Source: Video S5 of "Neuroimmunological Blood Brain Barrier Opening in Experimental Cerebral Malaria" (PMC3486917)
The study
The authors infect mice with rodent malaria parasites and use intravital confocal microscopy through a cover-slipped cranial window, in anaesthetised animals, to study the small blood vessels of the cerebral cortex during severe malaria.

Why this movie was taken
It belongs to the part that follows infected red blood cells in individual cortical microvessels, in mice (Swiss Webster according to the text; the strain is not given in the caption) infected with Plasmodium berghei ANKA expressing GFP and imaged at the onset of severe neurological signs. Green: GFP parasites inside infected red cells. Red: BSA-Texas Red, injected into the blood to label plasma in the vessel lumen; uninfected red cells and other non-fluorescent blood cells exclude it and look dark. Blue is probably Hoechst-stained nuclei (not stated for this movie). Single panel: a large branched vessel in the center, a capillary at bottom middle, a large vessel at upper right. 25 frames, about 1.63 s apart; printed clock 0.00 to 39.12 s. No scale bar in the frames.

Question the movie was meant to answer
How do infected red cells and the plasma marker behave in the different vessels in this field?

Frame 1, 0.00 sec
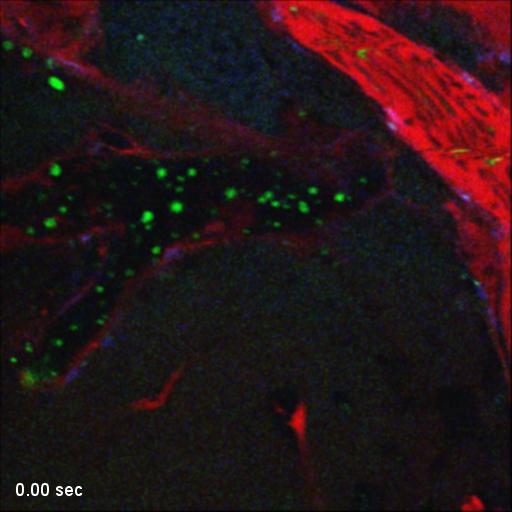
Cortical microvessels normally carry a steady stream of plasma and red cells past a tight endothelium, keeping neurons supplied with oxygen and glucose and albumin out of the tissue. Here *P. berghei* ANKA grows inside some of the red cells. The movie asks whether these infected cells keep moving in each vessel, and whether plasma still reaches it.

Already the neighbouring vessels differ. The large vessel at upper right is perfused: BSA-Texas Red fills it, and its red cells appear as dark streaks along its axis. Its few GFP parasites are drawn out into slivers, as expected when cells move during the laser scan. The central branched vessel holds dozens of compact, round GFP parasites across the whole lumen, so they are probably slow or stationary, though one frame cannot prove it. Its lumen nearly lacks the plasma marker, probably because tightly packed red cells, mostly uninfected, leave little room for plasma, or because labelled plasma barely enters. Faint marker follows its walls and nearby tissue, which could be a thin marginal plasma layer, albumin in or around the endothelium, or leakage. The capillary below holds plasma and appears to fork: a fragment of a second arm lies across a dark profile. That profile is about twice as wide as the lumen and as dark as other bodies scattered in the cortex, so it is probably a cell body or other unlabelled tissue in the crotch of the fork rather than a blood cell plugging the lumen.

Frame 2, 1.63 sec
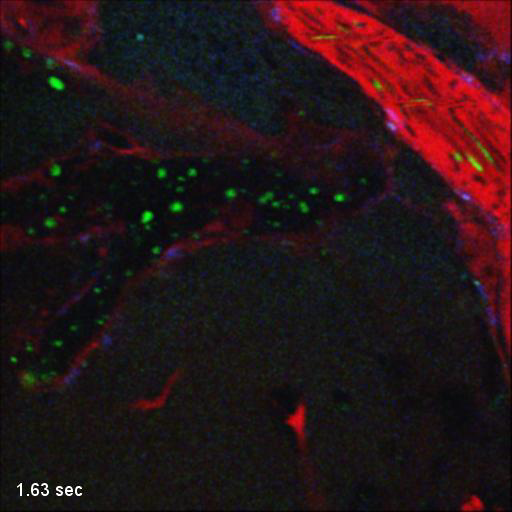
Blood in the central branched vessel has essentially stopped, while its large neighbour keeps flowing. Nearly every GFP parasite in the central lumen keeps its place and its spacing from the others over 1.63 s, which supports the earlier suspicion of arrest; at most, a few in the descending branch shift by less than a cell width. Because parasites in mid-lumen are as still as those near the wall, adhesion to endothelium alone is unlikely to hold them all. Probably the whole column of cells is stalled, with little driving pressure along it, though the uninfected cells cannot be followed individually.

In the perfused vessel, a new set of parasites has replaced the previous one, so infected cells are passing through. Some streaks lie along the scan lines in narrow bands, perhaps brief surges of faster flow with each heartbeat. The capillary still has its dark gap, and its plasma column has changed shape only slightly, so clear flow is not yet evident there.

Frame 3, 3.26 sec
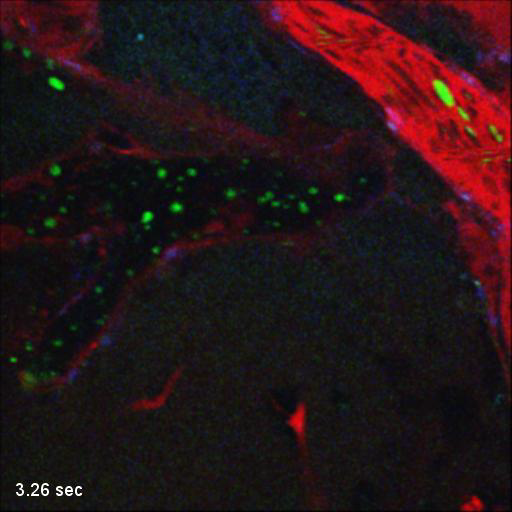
Flow and stasis persist side by side. In the central branched vessel, GFP parasites hold their positions through a third frame, including those in mid-lumen, and the plasma marker has not refilled the lumen. A few in the descending branch differ by only a fraction of a cell width, too little to call flow. The blockage has therefore lasted at least 3.26 s.

The perfused vessel has again exchanged its infected cells. One GFP body is much larger and brighter than the rest, drawn out along the vessel axis; motion during the scan probably stretches it, but it could also be a mature parasite, a gametocyte or a cluster of infected cells. Narrow bands of streaks recur at a different level while the vessel wall stays still, which favours brief surges in blood speed, probably heartbeats, over tissue movement.

The capillary keeps its dark gap and nearly the same plasma outline, so its plasma may be trapped, although a steadily flowing plasma column could look the same.

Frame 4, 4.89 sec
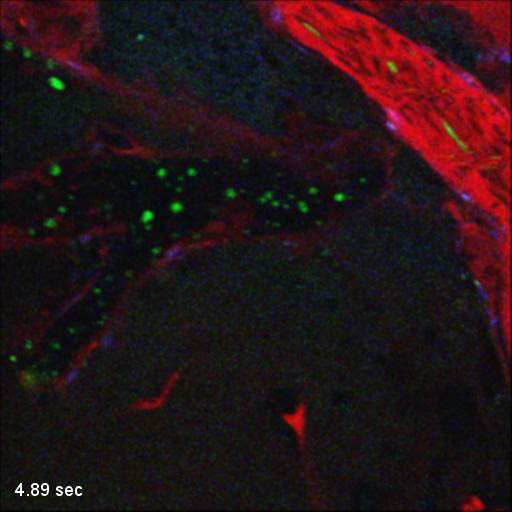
The stalled column in the central vessel is probably creeping slightly within its descending branch. Several GFP parasites there have slipped a fraction of a cell width along the axis, away from the trunk, while the wall nuclei and trunk parasites stay put. This suggests a small residual pressure, or faint pulsation rocking packed cells, rather than restored flow; the plasma marker still does not fill the lumen.

In the perfused vessel, the large GFP body has gone and different infected cells appear, so it was carried through rather than adherent; its identity remains open. Two bands of scan-aligned streaks now lie about a quarter of a second apart, if scanning fills the frame interval. That is compatible with a slow anaesthetised mouse heartbeat, though band spacing is irregular between frames.

The capillary's second arm, only a stub or detached fragment before, now joins the main column at its base, so plasma flanks the dark profile on both sides. The profile itself has not moved, as expected if it is tissue in the crotch of the fork. The arm could have refilled with plasma or come better into the optical plane; the main column shows no passing cells, so flow is not shown.

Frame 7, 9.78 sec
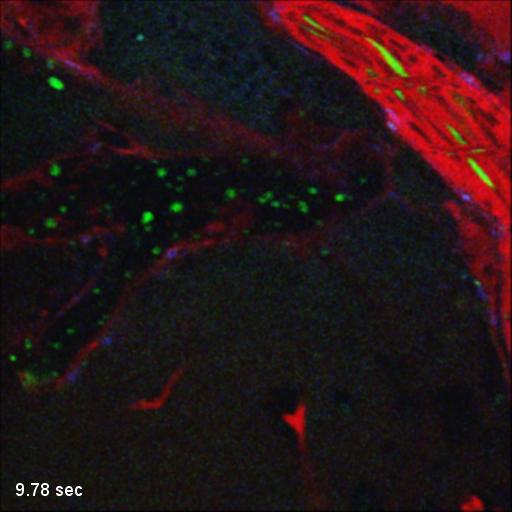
The stasis holds against a pulsing circulation. In the perfused vessel, surges recur about 0.2 s apart, as paired bands of scan-aligned streaks, if scanning fills the frame interval. That spacing is steadier than I judged before and would mean roughly 250-300 beats per minute, plausible for a mouse, whose heart under common anaesthetics averages about 235-285 (PMC8222234). Infected cells are exchanged every frame; their long, bright axial streaks are probably cells stretched by travelling with the scan, so streak length is poor evidence of parasite stage.

In the central vessel, trunk parasites remain fixed relative to wall nuclei. Those in the lower descending branch sit about half a small parasite's width farther from the trunk than at the start, but two of them had slipped almost all or part of the way back near 6.5 s. Rocking of packed cells fits this better, so far, than the sustained creep I suggested. The walls barely move, so the cells themselves shift within the vessel; labelled plasma still does not refill the lumen.

The capillary keeps its forked plasma and adjacent dark profile, with the second arm breaking and rejoining between frames. Its contents may be trapped, though steady plasma flow cannot be excluded.

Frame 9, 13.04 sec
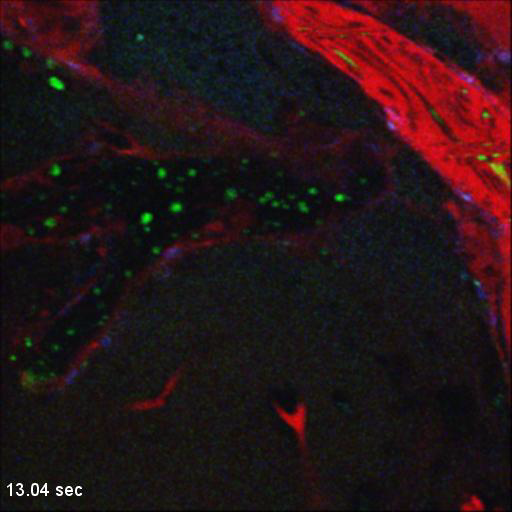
Stasis in the central branched vessel has now outlasted many pulses of the circulation. Its trunk parasites keep their places, and those in the descending branch sit only a fraction of a cell width farther from the trunk; labelled plasma has not refilled the lumen. A lasting lack of driving pressure along this column still fits best.

In the perfused vessel, infected cells are again exchanged and the dark red-cell streaks are long and smooth, so many cells are travelling at close to the scan's own speed. Plasma looks broader toward the vessel's lower end, but the share of lumen occupied by dark cells has barely changed, so a distinctly cell-poor stretch of blood is not shown. The clear scan-aligned bands are about 0.36 s apart, somewhat under twice the last spacing; a faint surge between them was probably missed, or the beat interval varies.

The capillary's second arm now runs unbroken from the main column along the dark profile, which keeps its place. Plasma probably filled the arm or the arm came into the optical plane; through-flow remains unproven.

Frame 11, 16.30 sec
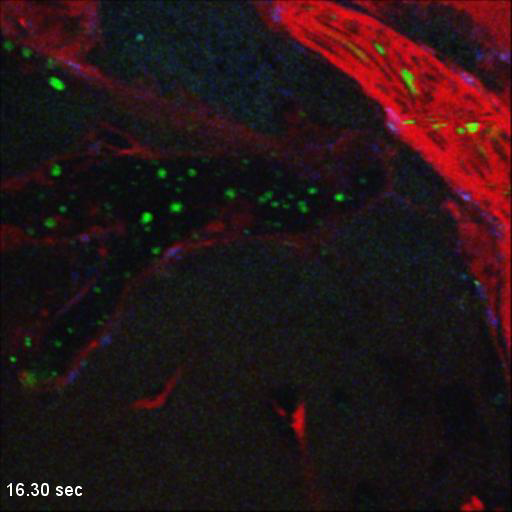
The capillary's second arm is switching between two states rather than reopening steadily. Between 14.67 and 16.30 s, the arm that had lengthened along the dark profile became notched and nearly cut off from the main column. The neighbouring plasma-filled segment shifted by a fraction of its own width over the same interval, so a slight movement of the tissue through the optical plane probably changed both. A blood cell sliding within the arm would also interrupt its plasma, but would not by itself move the neighbouring segment. The main column is unchanged and no dark cells pass along it, so the earlier lengthening was not a lasting gain in perfusion.

In the perfused vessel, infected cells keep arriving, several of them along one scan-aligned band. Only that band is clear; because the vessel crosses only the first part of each scan, a single clear band does not argue against a regular beat.

The central branched vessel remains stalled: its trunk parasites keep their arrangement and labelled plasma has not entered the lumen.

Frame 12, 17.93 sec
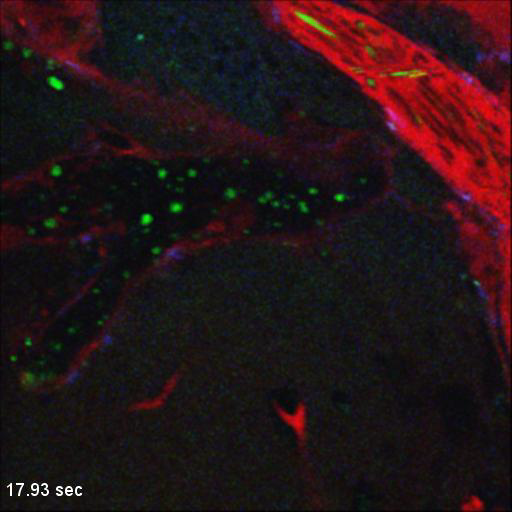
The capillary's second arm has rejoined the main column, forming a Y around the dark profile, only one frame after it was nearly cut off. The neighbouring plasma-filled segment has shifted back at the same time and looks a little thinner and dimmer, so a small to-and-fro movement of the tissue explains the reversal at least as well as a blood cell easing back in the arm. Neither progressive blockage nor clearance fits a change that reverses within 1.63 s, and the profile in the fork has not moved.

The large vessel stays perfused: a new set of infected cells has replaced the last, again with a single clear band of scan-aligned streaks. The vessel occupies only the first third or so of each scan, roughly 0.6 s, and weak surges smear cells less, so a missing band says little about the rhythm.

In the central vessel, GFP parasites keep their arrangement, apart from sub-cell shifts in the descending branch, and labelled plasma has not refilled the lumen, so stasis has lasted nearly 18 s.

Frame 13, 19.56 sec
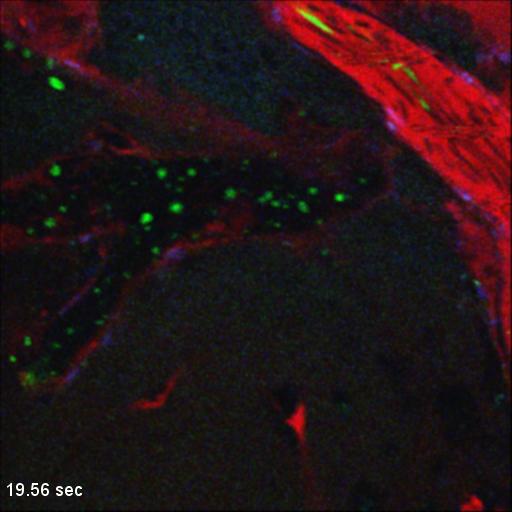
The capillary's plasma has lost its second arm again, leaving one column with a short stub. This repeated reversal, with the dark profile and the main column unchanged, fits slight movement of the brain tissue through the optical plane; intermittent filling of the arm remains possible. Faint GFP spots appear beside the central vessel in this frame, but such flickers are weak evidence for either reading.

The central column remains stalled, its trunk parasites holding their arrangement without plasma refilling. In its descending branch, several parasites now lie up to half a small parasite's width beyond where they began.

The large vessel still exchanges most infected cells. One long streak upstream recurs in nearly the same place; its elongated form suggests different moving cells on a similar path, though a retained cell is possible. Two scan-aligned bands return, roughly 0.2 s apart, the same spacing as near 10 s, which favours a heartbeat.

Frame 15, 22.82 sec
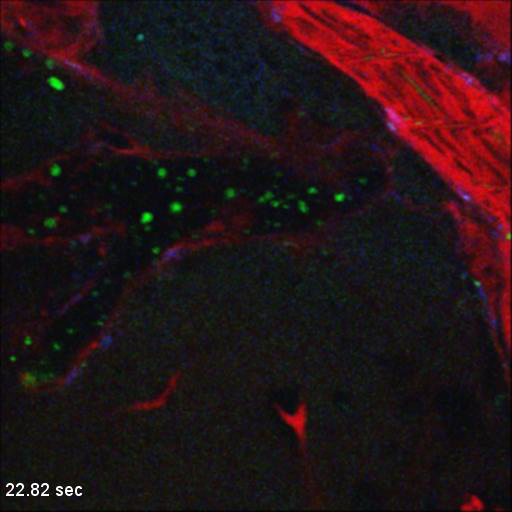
The capillary's plasma has re-formed its second arm, and the most likely cause is tissue moving slightly through focus. The arm is thin and broken at 21.19 s and a clear Y by 22.82 s, while the nearby plasma-filled segment lengthens and shifts with it. Such changes in separate structures suggest shared motion, perhaps linked to breathing. The dark profile in the fork has not changed, and no dark cell has crossed the main column in any frame so far.

In the central vessel, trunk parasites keep their spacing and plasma has not refilled the lumen, so stasis has outlasted this movement, at nearly 23 s. In the descending branch at least one parasite has both dimmed and slipped about half a small parasite's width farther from the trunk; the branch walls did not move with it, so this is a local shift of a cell within the stalled column.

The large vessel stays perfused, with scan-aligned bands again about 0.2 s apart. Its long upstream GFP streak gives way to a short body, then disappears, which favours passing infected cells over a retained one. Only faint GFP streaks remain in the main stretch, probably chance variation in arrivals.

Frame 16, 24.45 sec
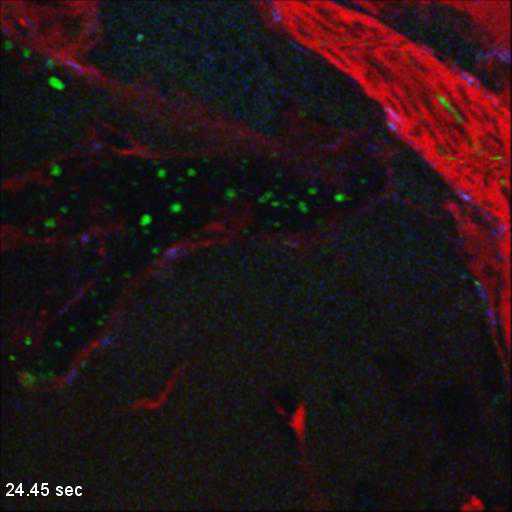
Red-cell streaks in the large vessel have become shorter and denser for part of this interval, without blood stopping. A streak's length depends on how a cell's speed matches the scan, so slower cells, faster cells or more crowding could cause this; similarly short streaks crossed the vessel in several earlier frames, so this is part of its ordinary fluctuation. Infected cells still pass through: a brighter GFP streak and two short scan-aligned ones replace the previous set. One surge level stands out, with a fainter one upstream.

In the central branched vessel, cells in the descending branch do not move together. Two GFP parasites sit slightly nearer the trunk, whereas the large parasite at the branch mouth has moved away from the trunk by about a fifth of its width. Weak pressure therefore seems to shift cells individually within a stalled column. Labelled plasma still does not refill the lumen.

The capillary's second plasma arm is broken again, another reversal that says little about its flow.

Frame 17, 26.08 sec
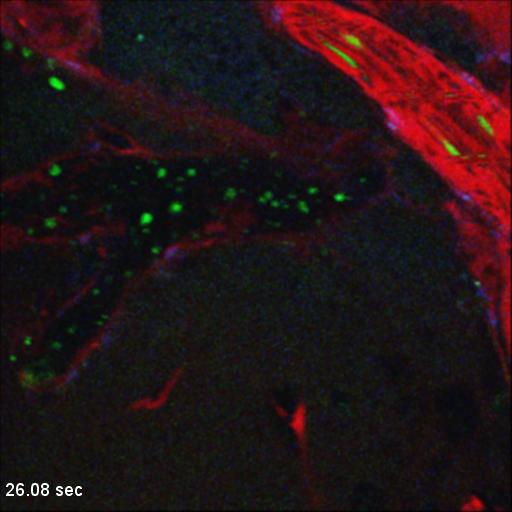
Longer dark red-cell streaks have returned in the large vessel beside a broader plasma zone along the wall nearest the central vessel, so the change at 24.45 s was brief. At least four elongated GFP bodies replace the previous ones, which fits chance clustering of passing infected cells. Two bands of scan-aligned streaks are again roughly 0.2 s apart; this spacing keeps returning, so they are probably heartbeats, with weaker beats missed in some frames.

The central branched vessel remains stalled: trunk parasites keep their spacing and labelled plasma has not entered. In the descending branch the large parasite at the mouth and a smaller one farther along have slipped back toward the trunk by a small fraction to half of a small parasite's width, undoing part of their earlier advance. This is rocking of loosely held cells, not restored flow. The capillary's broken plasma arm is unchanged.

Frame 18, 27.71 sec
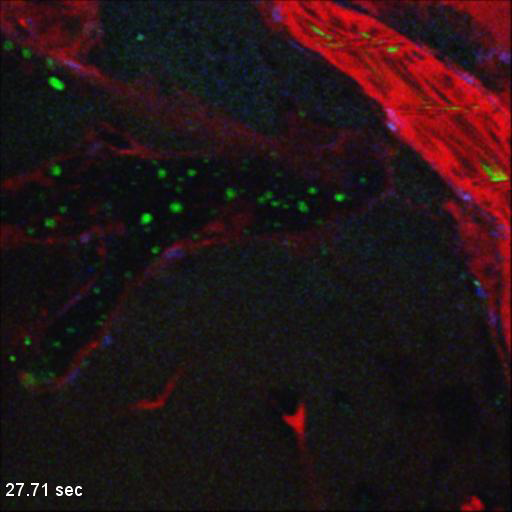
The large vessel now gives the clearest sign yet that its flow pulses with the heartbeat. Three bands of scan-aligned streaks cross it at nearly equal spacing, about 0.21 s apart if scanning fills the frame interval, or close to 280 beats per minute. That lies within the range reported for anaesthetised mice, and is faster than their breathing at about 150-185 per minute (PMC8222234). At the lowest band one GFP body bends from an axial streak into a scan-aligned one, as expected if a passing infected cell suddenly changed speed mid-scan, although two overlapping cells could look similar. The previous infected cells are gone and long red-cell streaks persist, so perfusion continues.

The central branched vessel does not carry this pulse as flow: its GFP parasites hold their arrangement and labelled plasma still does not refill the lumen. The capillary's plasma arm has rejoined into a Y, again fitting slight tissue movement rather than renewed flow.

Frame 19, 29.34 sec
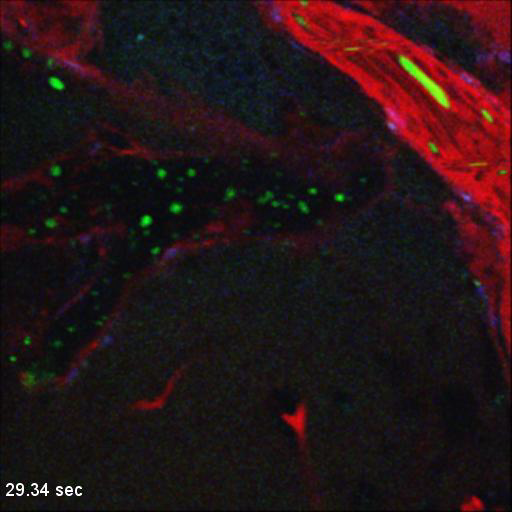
The large vessel's flow is probably fastest near its axis and slower beside the endothelium, as in laminar flow. One very bright infected cell is drawn into a long streak well inside the lumen, whereas two GFP bodies nearer the opposite walls are much shorter. A cell travelling with the scan stretches more the closer its speed comes to the scan's, so blood here probably runs toward the vessel's lower end. The long streak is about as wide as the largest arrested parasites in the central vessel, which favours one fast-moving infected cell over a cluster.

Two surge bands now lie about 0.38 s apart, nearly twice the last spacing. The long streak ends about halfway between them, roughly where a missed beat would fall; a surge may have swept that cell ahead of the scan, but this is a guess.

The central vessel's trunk parasites keep their arrangement without plasma refilling, so stasis has lasted over 29 s. In the descending branch, the large parasite at the mouth and a smaller one beyond it have stepped away from the trunk again, by up to half a small parasite's width. The capillary's Y-shaped plasma is essentially unchanged, so its flow remains unproven.

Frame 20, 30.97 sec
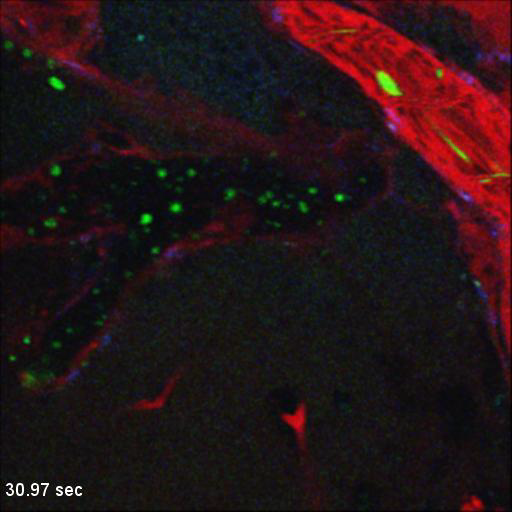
The large vessel's flow again appears to pulse with the heartbeat. Three nearly evenly spaced bands of scan-aligned streaks cross it, about 0.21-0.25 s apart if scanning fills the interval, or roughly 260 beats per minute. One falls between two others more than 0.4 s apart, so the wider gap in the previous frame probably did contain a missed beat. A large GFP body bends along the scan direction just above the middle band, as if the surge caught it mid-scan.

That body and a smaller one near the opposite wall are short, while a thin streak farther inside is longer, supporting slower flow beside the endothelium. The large body could be a mature parasite or a cluster; motion blurs the distinction.

The central branched vessel remains stalled for nearly 31 s: its trunk parasites keep their spacing, and labelled plasma does not refill the lumen. In the descending branch, the parasites that had just stepped outward have slipped partly back toward the trunk, so the column rocks without flowing. The capillary's plasma is essentially unchanged.

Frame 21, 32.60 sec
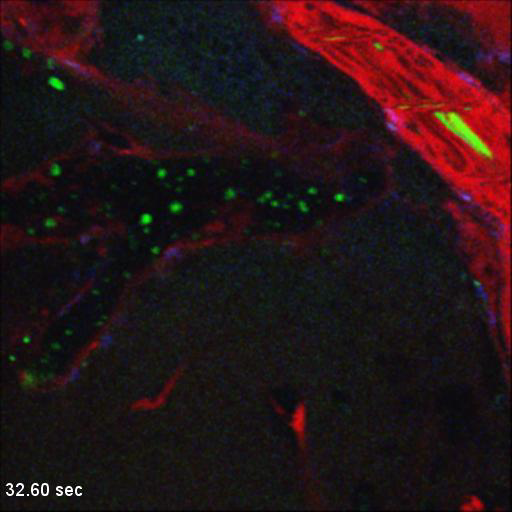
The large vessel keeps delivering infected cells on a pulsing flow. Its scan-aligned bands again number three, the lowest faint, about 0.22 s apart if scanning fills the interval. A second consecutive frame at this spacing strengthens the heartbeat reading, near 270 beats per minute. A large GFP body begins abruptly just below the middle band, so a parasite-bearing cell or cells probably came under the scan as that surge eased, then travelled with it. Motion explains its length but less easily its width, roughly twice that of most arrested parasites, and its notched upstream end suggests two infected cells side by side; one large mature parasite or gametocyte remains possible. Dark looped outlines beside it are probably blood cells stretched the same way.

The central branched vessel feels no visible effect: its parasites keep their spacing and labelled plasma does not refill the lumen, so stasis approaches 33 s. The capillary's second arm has thinned and broken again, another reversible change that does not demonstrate flow.

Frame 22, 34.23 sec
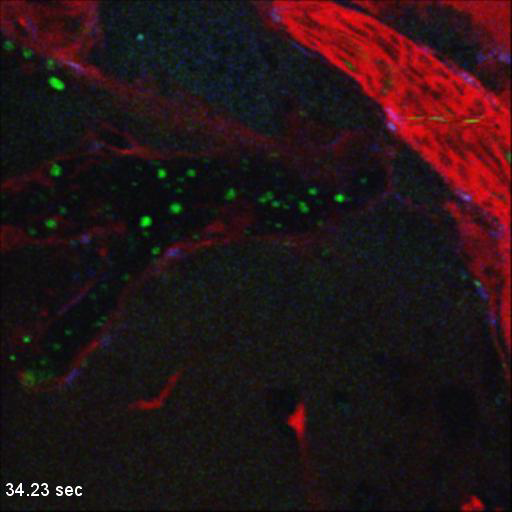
Red-cell streaks in the large vessel are again short and dense in place of the long, looped outlines of the last frame, and the large GFP body has been carried away. The share of lumen filled by dark cells has hardly changed, so a different cell speed relative to the scan is likelier than crowding; such frames recur throughout the movie. Blood has not stopped: three separate GFP streaks lie along the scan at one level across the lumen, as if a single surge swept several infected cells past nearly together. Only that band is clear, perhaps because weaker surges smear cells less.

The central branched vessel remains stalled beyond 34 s, but cells in its descending branch have advanced away from the trunk. The large parasite at the mouth has moved by about a fifth of its width since the last frame, and a small one farther along by most of its own width; the branch walls and trunk parasites do not move with them. Slow local displacement, with plasma still not refilling, suggests weak pressure working on loosely held cells. The capillary's second plasma arm has shortened to a stub and the nearby plasma-filled segment has thinned and dimmed, again fitting slight tissue movement rather than flow.

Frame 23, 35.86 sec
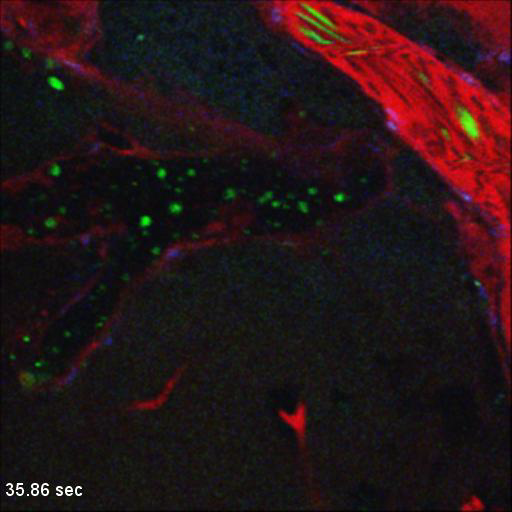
The large vessel's red-cell streaks are long again between two bands of scan-aligned streaks, while shorter, crowded ones persist below the lower band, suggesting that speed changes even within one scan. Several infected cells pass nearly together upstream as parallel GFP streaks; the one closest to the wall is shorter, fitting slower flow beside the endothelium. Farther along, a broad GFP body is wider than most arrested parasites, so it may be a mature parasite, a gametocyte or paired infected cells. The bands are about 0.36 s apart; a weak beat between them was probably missed, with some variation in the beat interval.

The central branched vessel is still stalled near 36 s: trunk parasites keep their spacing, without plasma refilling. Cells in the descending branch hold the outward positions they had just reached. Near the branch's far end a bright GFP spot appears where only faint signal lay before, so a parasite has probably slipped into the optical plane there. The capillary's Y has returned, another reversal without evidence of flow.

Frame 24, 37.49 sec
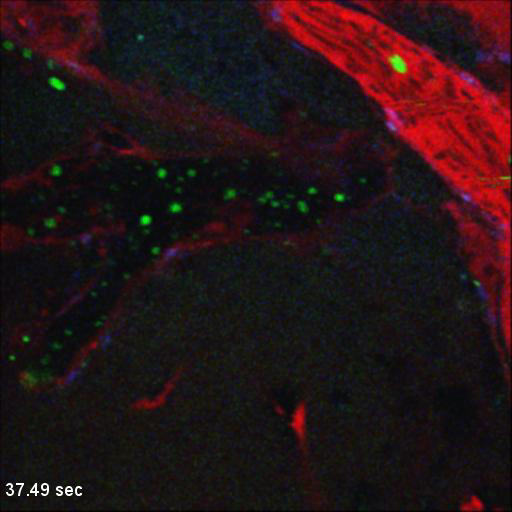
The large vessel keeps exchanging infected cells, and its pulse signature has returned to the earlier interval. The parallel GFP streaks and broad body of the last frame are gone. One compact bright body now lies upstream of where that broad one was, so it is probably a new arrival, given the inferred flow direction. It is much less drawn out than many infected cells here, and the dark red-cell streaks are short as well, so blood speed was probably poorly matched to the scan at this moment. The body is as wide as the largest arrested parasites, which fits a mature parasite but does not prove it. Two bands of scan-aligned streaks lie about 0.24 s apart, close to 255 beats per minute.

The central branched vessel is still stalled at 37.49 s, with trunk parasites in place and no plasma refilling. Near the far end of its descending branch, the GFP spot that had just brightened has faded sharply, so that parasite left the optical plane again or moved on. The capillary's plasma arm breaks once more, with its main column unchanged.

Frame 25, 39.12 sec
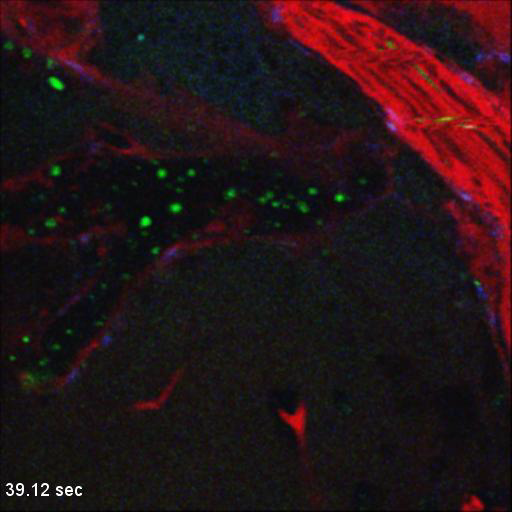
Long dark red-cell streaks cross the large vessel again, the smoothest of the movie, so many cells now travel close to the scan's own speed. The compact infected cell has gone, and several others cross together as scan-aligned streaks at one clear band. A fainter band upstream is again about 0.2 s away, consistent with the heartbeat spacing seen before.

The central branched vessel is still stalled, but not exactly as it began. Its trunk parasites, mid-lumen and near the wall, stand within a small fraction of a cell width of their first positions, and labelled plasma has not refilled it. In the descending branch, cells have crept away from the trunk: the large parasite at the mouth by nearly half its width, and smaller ones farther along by one to two of their own widths, while the walls stayed put. That is roughly a thousand times slower than the cells in the perfused vessel. Infected and uninfected cells are probably held together by lack of driving pressure, but whether obstruction, adhesion or swelling caused this is not shown. Any effect on nearby neurons is also unseen.

The capillary's Y has returned as its neighbouring plasma segment shifts with it, again fitting slight tissue movement. No dark cells have been seen passing along its main column, so it probably carries few or no red cells.

